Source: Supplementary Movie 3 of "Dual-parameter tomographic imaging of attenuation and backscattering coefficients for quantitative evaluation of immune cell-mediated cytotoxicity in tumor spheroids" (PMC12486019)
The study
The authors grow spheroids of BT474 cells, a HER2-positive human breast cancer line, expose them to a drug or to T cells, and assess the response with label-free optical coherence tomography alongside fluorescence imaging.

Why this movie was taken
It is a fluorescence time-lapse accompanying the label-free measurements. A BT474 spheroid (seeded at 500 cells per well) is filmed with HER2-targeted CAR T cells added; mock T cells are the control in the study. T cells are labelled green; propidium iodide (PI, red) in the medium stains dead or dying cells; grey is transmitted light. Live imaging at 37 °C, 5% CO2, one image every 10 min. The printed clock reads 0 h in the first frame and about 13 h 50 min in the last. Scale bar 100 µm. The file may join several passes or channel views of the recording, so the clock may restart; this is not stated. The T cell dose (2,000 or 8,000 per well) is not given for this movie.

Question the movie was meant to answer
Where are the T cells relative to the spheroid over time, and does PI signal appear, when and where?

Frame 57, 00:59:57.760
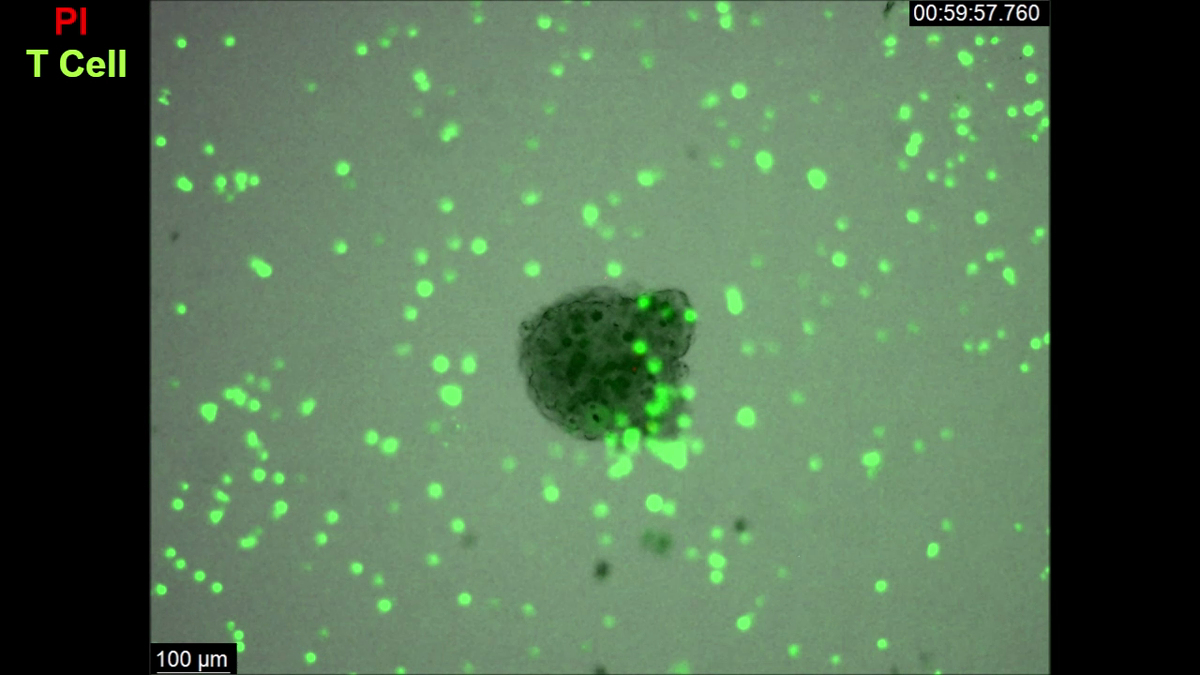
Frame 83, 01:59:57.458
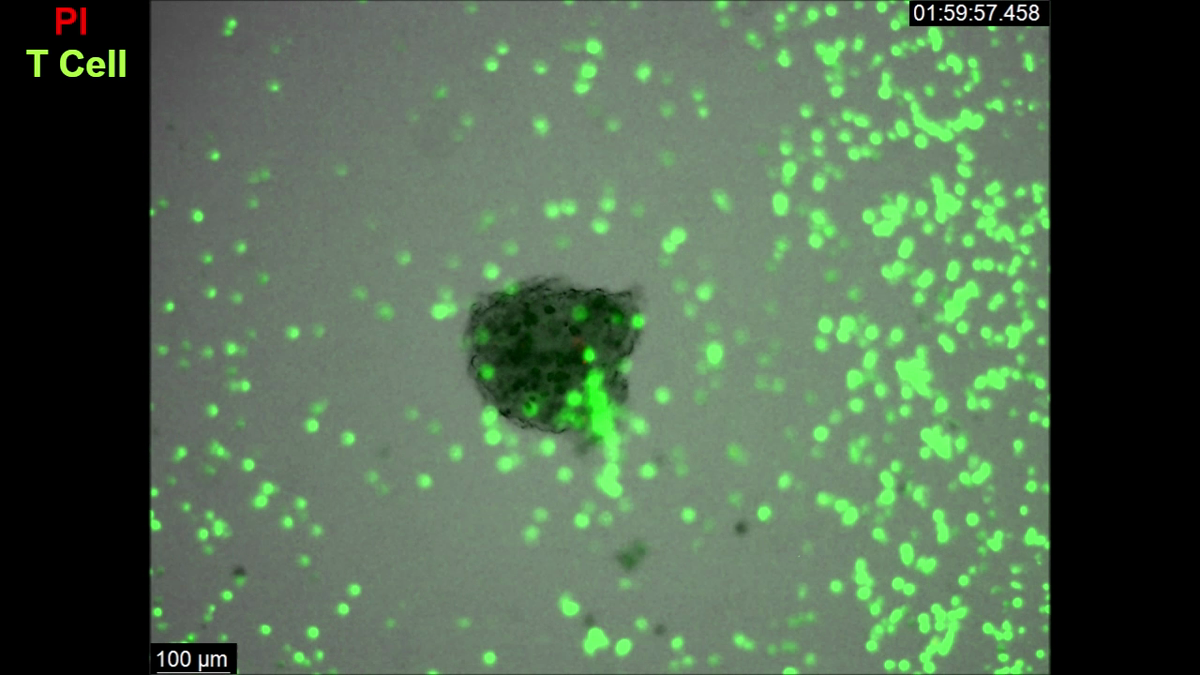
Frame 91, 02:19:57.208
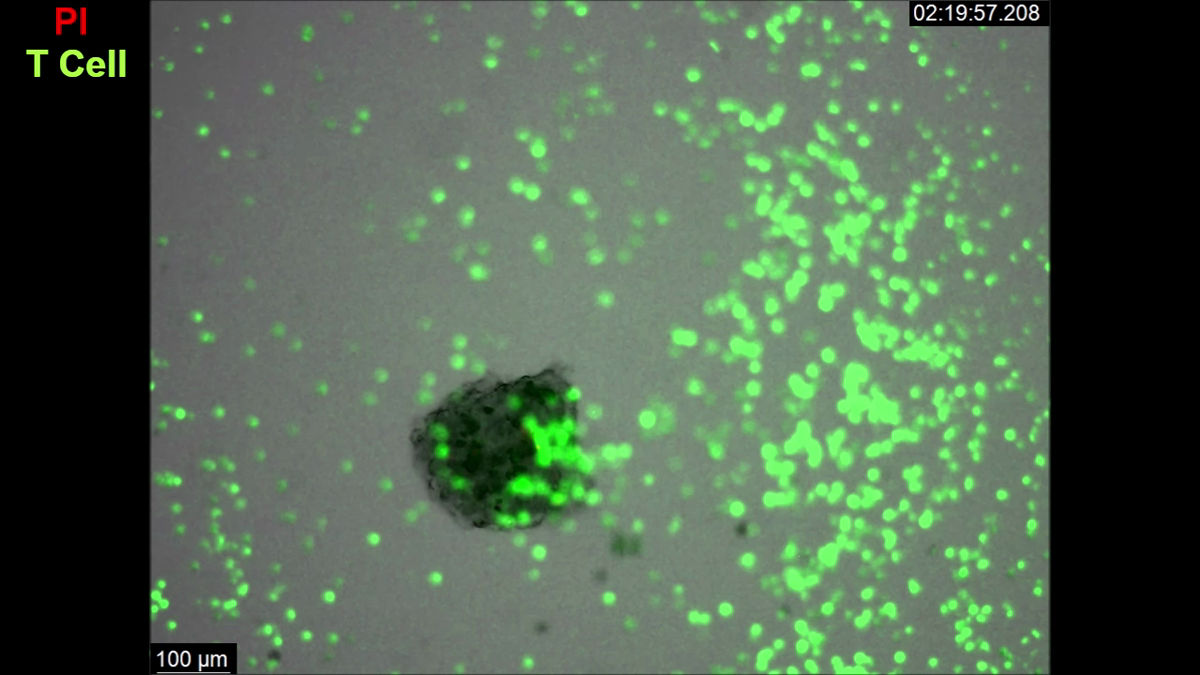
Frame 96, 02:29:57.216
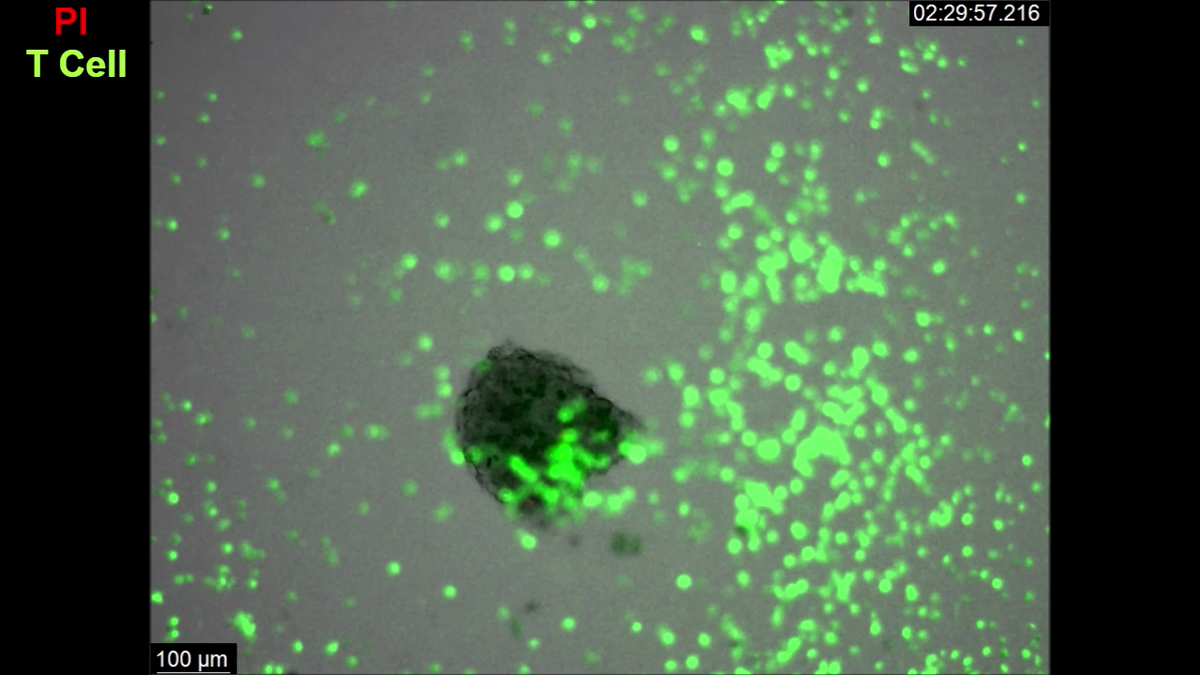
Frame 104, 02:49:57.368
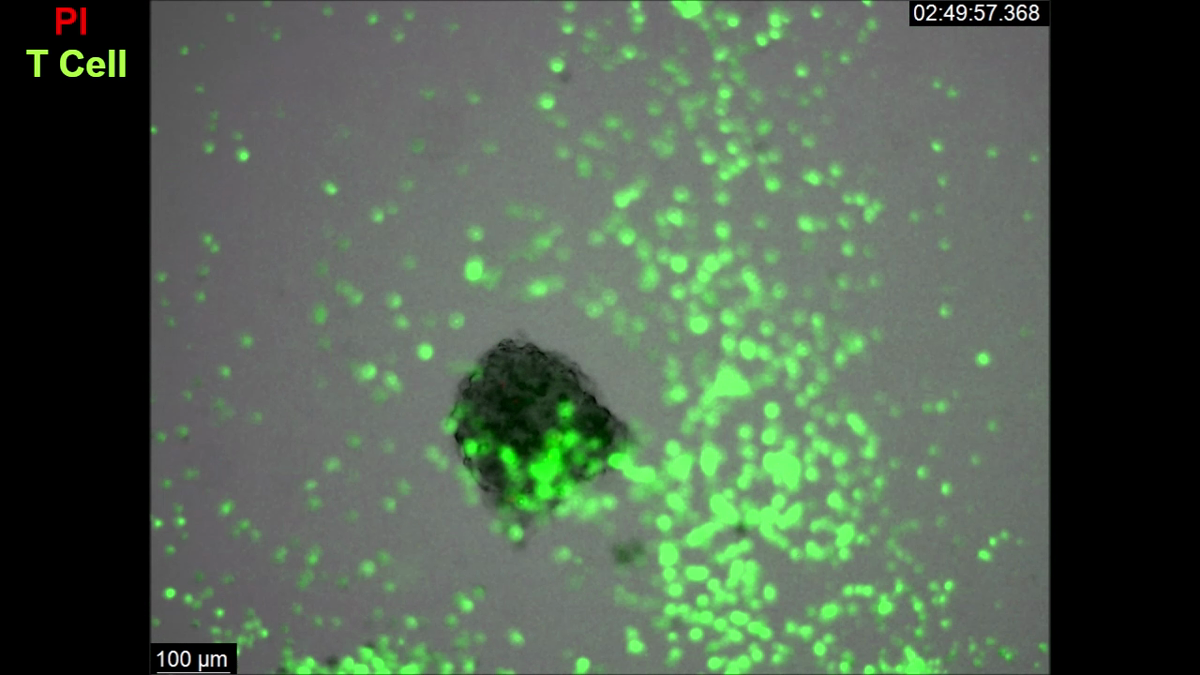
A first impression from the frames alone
The region held longest by T cells may be among the last to take up PI. T cells gather at and beside the lobed flank in the first hour. Bound clumps are then carried with this side through several turns, and the pointed tip still holds T cells at 10:19. Yet the tip is PI-poor at 10:19, when most of the middle and lower tumour is positive, and gains clear signal only after about 11:20. That the lobe, pointed corner and tip are one region is inferred from following rotations across ten-minute gaps. Contact alone would predict the reverse order. Low HER2, nonproductive or exhausted T cells, slower apoptosis, or a thinner tip giving less projected PI could explain it.

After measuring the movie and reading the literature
Tumour tip dies late, but not from contact
In one filmed tumour ball, a lobe carrying killer T cells stains for death late, but it was not the region held longest by T cells, and an edge with almost no T cells stained about as late.

The claim was that the part of a BT474 spheroid held longest by HER2 CAR T cells is among the last to die. It rests on one spheroid in one movie, and the test it most needs came out against it: the lobe was not held longest. Of 9 separate rim patches, 5 carried more T cells over 12 h, and the early cluster sat mostly in the notch beside the lobe.

Two other parts hold. The lobe, the pointed corner and the late tip are one piece of tissue: each turn was registered step by step, and internal dark marks persist. The lobe is also late. At 10.3 h its PI is the lowest of ten rim regions, and remains so, narrowly, after dividing by optical density. It is less late than written: PI rises from about 9-9.5 h and covers a third of the lobe by 10:20.

Is long contact linked to late death? Not here. Per pixel there is almost no relation (rho -0.04), while distance from the edge and optical density do predict onset (-0.59, -0.60). Among rim patches the trend, where present, is that more contact goes with more PI at 10.3 h (+0.73, p 0.02, 9 neighbouring patches). That is weak evidence, since other onset measures show no link. The rim at lower left, nearly free of T cells, has a median onset as late as the lobe or later.

The untreated and mock-T spheroids also show PI in the middle before the rim (Fig. 5F). A thin rim lays fewer dead cells into a widefield image, so a late tip is expected without any failure of T cells. This is inference. Confocal Fig. S8 and an endpoint study of the same cell pair (PMC8744335) place dead cells at the periphery, so the centre-first order in these movies may not be the true order of death.

Geometry is not the whole account. Matched for depth and density, the lobe still lags by 0.77 h; 3 of 36 overlapping rim patches, all on the T-poor side, lag as much. Local resistance, low HER2, poorly killing T cells or loss of dead cells remain untested. Published BT474 spheroids have more HER2 at the rim, which does not favour low HER2. Delayed multi-hit killing is known (PMC8410835).

The source paper reports no regional comparison. What remains is one lobe with a small unexplained delay. The proposed reversal, longest contact and latest death, is not supported.

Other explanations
1) Delayed or multi-hit killing, with death set by later T cell crowding at the other side (15%). FOR: the lower right rim, most T-covered at 8-12 h, is among the first rim to turn positive; additive killing is published (PMC8410835). AGAINST: does not explain rim-late PI without T cells.
2) Local resistance, low HER2 or nonproductive/exhausted T cells at the lobe (8%). FOR: 0.77 h residual lag and lowest normalised PI. AGAINST: T-poor 200-degree rim has later median onset; in another study BT474 spheroids have more HER2 at the rim (PMC12729668). Untested directly.
3) Dead tip cells shed, losing PI (8%). FOR: one red spot at the tip at 6.5-7.3 h then gone. AGAINST: a single spot, possibly a dying T cell.
4) Tracking error or green hiding red (4%). AGAINST; R-B of green pixels only 5-7 up to 11 h, 17 at 12 h.

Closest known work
Nearest opened: PMC8410835 (passages): most first CTL contacts do not kill, several hits needed, death delayed. Same: contact need not bring prompt death. Differs: single cells in collagen and in vivo, no region-by-region timing on a spheroid.
PMC9166723 (passages): CTLs cluster on B16-OVA spheroids and fragmentation occurs near clusters; opposite sign to the claim, in line with my patch trend.
PMC8744335 (passages): HER2-CAR T on BT474 spheroids, dead cells at the periphery around a live core at 24 h; endpoint only, and against a rim-late order of real death.
PMC12729668 (passages): HER2 falls from rim to core in BT474 spheroids.
PMC7386628: abstract opening only, not opened.
Left as new: only an unexplained lag of about 0.8 h in one lobe of one spheroid.

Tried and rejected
Against my reading: lobe PI lowest of 10 regions at 10.3 h, also after density normalisation; 0.77 h residual lag after matching; the 80-degree patch, T-rich and beside the lobe, is also late (9.5 h); confocal Fig. S8 and PMC8744335 place dead cells at the periphery, so projected centre-first PI may misstate the true order. Against a strong 'contact brings death' reading: the per-pixel link is near zero, the 12- and 18-sector trends were not significant, and mean>20 and PI/OD>15 onsets show no link (rho -0.27 and -0.21). Discarded: first mask, which caught the black border. Registration stops at 12.2 h. T cell maps are projections, so cells over or under the spheroid count as contact. Searches found no matching regional report.

